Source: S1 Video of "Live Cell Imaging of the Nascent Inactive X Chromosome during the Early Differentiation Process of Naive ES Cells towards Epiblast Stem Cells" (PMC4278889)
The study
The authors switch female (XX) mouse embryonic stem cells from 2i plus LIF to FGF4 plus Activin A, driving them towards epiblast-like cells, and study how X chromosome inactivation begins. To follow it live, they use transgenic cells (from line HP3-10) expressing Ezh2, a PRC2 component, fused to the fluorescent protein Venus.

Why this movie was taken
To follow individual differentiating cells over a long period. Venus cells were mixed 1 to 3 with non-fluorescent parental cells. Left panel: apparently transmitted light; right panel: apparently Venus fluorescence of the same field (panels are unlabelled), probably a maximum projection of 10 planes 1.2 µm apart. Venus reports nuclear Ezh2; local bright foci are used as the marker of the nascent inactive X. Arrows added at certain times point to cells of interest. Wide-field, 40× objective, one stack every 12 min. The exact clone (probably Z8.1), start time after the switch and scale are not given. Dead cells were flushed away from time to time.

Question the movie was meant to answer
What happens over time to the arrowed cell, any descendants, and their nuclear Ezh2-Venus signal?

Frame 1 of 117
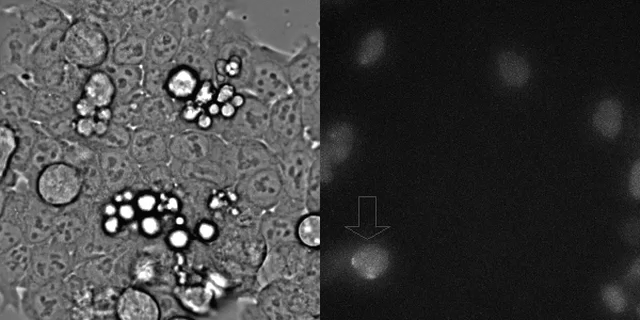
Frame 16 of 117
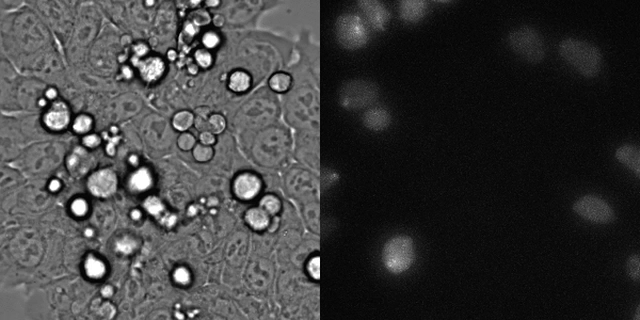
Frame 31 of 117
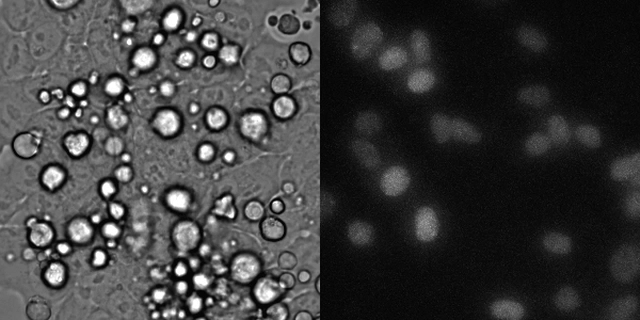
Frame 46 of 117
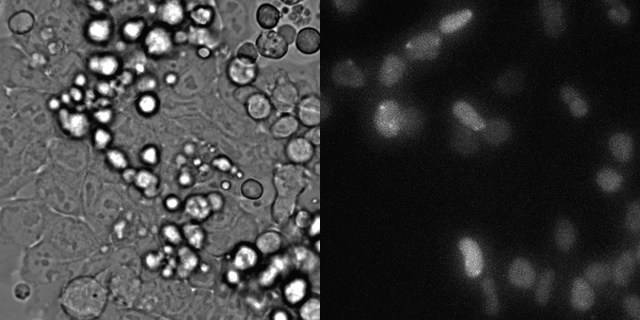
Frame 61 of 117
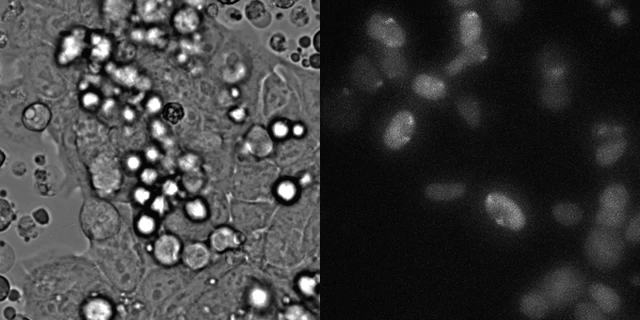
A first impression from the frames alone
Two Ezh2-Venus sites recur in three generations of one lineage while a neighbour keeps one. Seen: two separable sites in the mother (about 1-13), in both daughters (in many frames of 45-86) and in one granddaughter (101-117), while an equally bright neighbour keeps one focus or bar (about 104-117). Known: other female ES cells leaving the naive state can coat both X chromosomes with Xist, but this is reported as transient. Inference: recurrence after two mitoses looks more like an inherited property than a passing state. It could be a tetraploid lineage silencing two of four Xs, repeated biallelic Xist expression, or one X territory that always splits into two PRC2-rich parts. Venus alone cannot choose, and the second site is weaker and sometimes hidden.

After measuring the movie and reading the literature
Two silenced-X marks return through two cell divisions
In one family of mouse stem cells, a mother with two bright spots, each probably marking an X chromosome being shut down, gave two daughters that both regained two spots, but only one of the two granddaughters followed did; the source paper made the movie to show this kind of cell.

The decisive tests, Xist or X-chromosome labelling, X number and DNA content in these tracked cells, cannot be run on this movie, and one lineage cannot show heritability. What can be counted is two foci in 1 of 1 mother, 2 of 2 daughters and 1 of 2 followed granddaughters.

Each female mouse cell normally silences one X. In this differentiation system up to 15% of cells coat both with Xist RNA, and Ezh2-Venus foci mark coated Xs.

The foci are real. In the mother two spots sit over 20 px apart in 7 of 7 early frames, though in only 6 of 14 later ones. She rounds at about frame 26; the daughters appear at 27 without clear foci. The upper daughter shows two foci in 38 of 40 frames from 45 to 86. The lower shows no second focus in 15 frames from 28 to 44, then two in 15 of 32 measured frames, clearest shortly before she rounds at 87-88. Her lower child shows none in 11 frames, then two in 9 of 10 from frame 101. In 276 reference nuclei 11% pass the same threshold.

Two measurements go against the first reading. The other granddaughter shows no second focus in 19 frames. And the one-bar neighbour probably descends from a nucleus that had two close foci in 10 of 12 frames before dividing, so it looks like a two-to-one change and not an independent control. That link crosses a division and is not certain.

Sister movies are also mixed: two foci return in S3 and, asynchronously, in S6, but not in S4 or S5; S2 stays at one. None follows a two-focus cell over two divisions.

The source paper supplied this movie as one of three two-territory cells completing two divisions. In sister cultures it matched foci to Xist clouds and found two Xic signals in over 95% of two-cloud cells. The simplest inference is both Xs of a diploid cell, with PRC2 released at mitosis and re-recruited at variable delay. Extra Xs are not excluded: Fig 1E shows more such cells at 72 h, the mother is large, and the cycle is long at about 12.3 h if frames are 12 min apart. The granddaughter's nucleus is of ordinary size, but area is a poor ploidy measure. A split single territory is unlikely given the mother's separation.

Later work agrees that biallelic Xist occurs in epiblast and, transiently, in differentiating ES cells. What remains unreported is a per-descendant count for one pedigree. The core is real and is already the stated point of the movie.

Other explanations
1. Extra X copies (XXX or tetraploid), about 0.15. Untested in these cells. For: mother's area 1004 px exceeds the population 90th percentile (885); in Fig 1E about a fifth of two-cloud HP3-10 cells at 72 h had 3-4 Xic signals (read from the plot); the long 12.3 h cycle may also fit an abnormal cell. Against: lower granddaughter 622 px, neighbour 646, population median 608; daughters 843-847 against 779 for the neighbour's presumed mother. Projected area is a weak ploidy measure.
2. One X territory split in two, about 0.04. Against: separation over 20 px in the mother, over half the nuclear diameter; Xist FISH matched focus number in sister cultures. For: separations can fall to 5-7 px in the daughters. X paint would be needed.
3. Noise, overlap or projection, about 0.01 for the strong runs (7/7, 38/40, 9/10 against an 11% reference). It matters for weak single frames.
4. Neighbour as a stable one-focus control: not supported; its likely mother had two.

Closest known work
Nearest, opened: PMC4278889 (source). Same movie, same two-focus lineage, same dualXi reading. Left as new: only a per-descendant count for one pedigree (1/1, 2/2, 1/2) and the neighbour's probable two-focus origin.
PMC6403393 (passages read): about 15% of mouse epiblast cells at E5.25-5.5 express Xist biallelically; cites the source. Fixed, no lineage.
PMC8206119 (passages read): transient biallelic Xist and silencing before the monoallelic state in mouse ES cells. Single-cell RNA-seq, no tracking.
Abstract only: PMC5989057 (Xist on both Xs at exit from naive state); PMC7926250 (live H3K27me3 on the X); PMC12431858 (Xist-associated proteins leave the inactive X in mitosis).

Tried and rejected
Neighbour as control: rejected, backward tracking leads to a two-focus mother. Threshold 0.2: rejected, 48% of nuclei pass. Ploidy from projected area: no doubling in the granddaughter, mother large, inconclusive. Cycle length 12.3 h against 8.75±1.25 h: noted, not pursued, since timestamps are missing and the paper reports no difference for two-focus cells. First quantification returned no output and was rewritten.

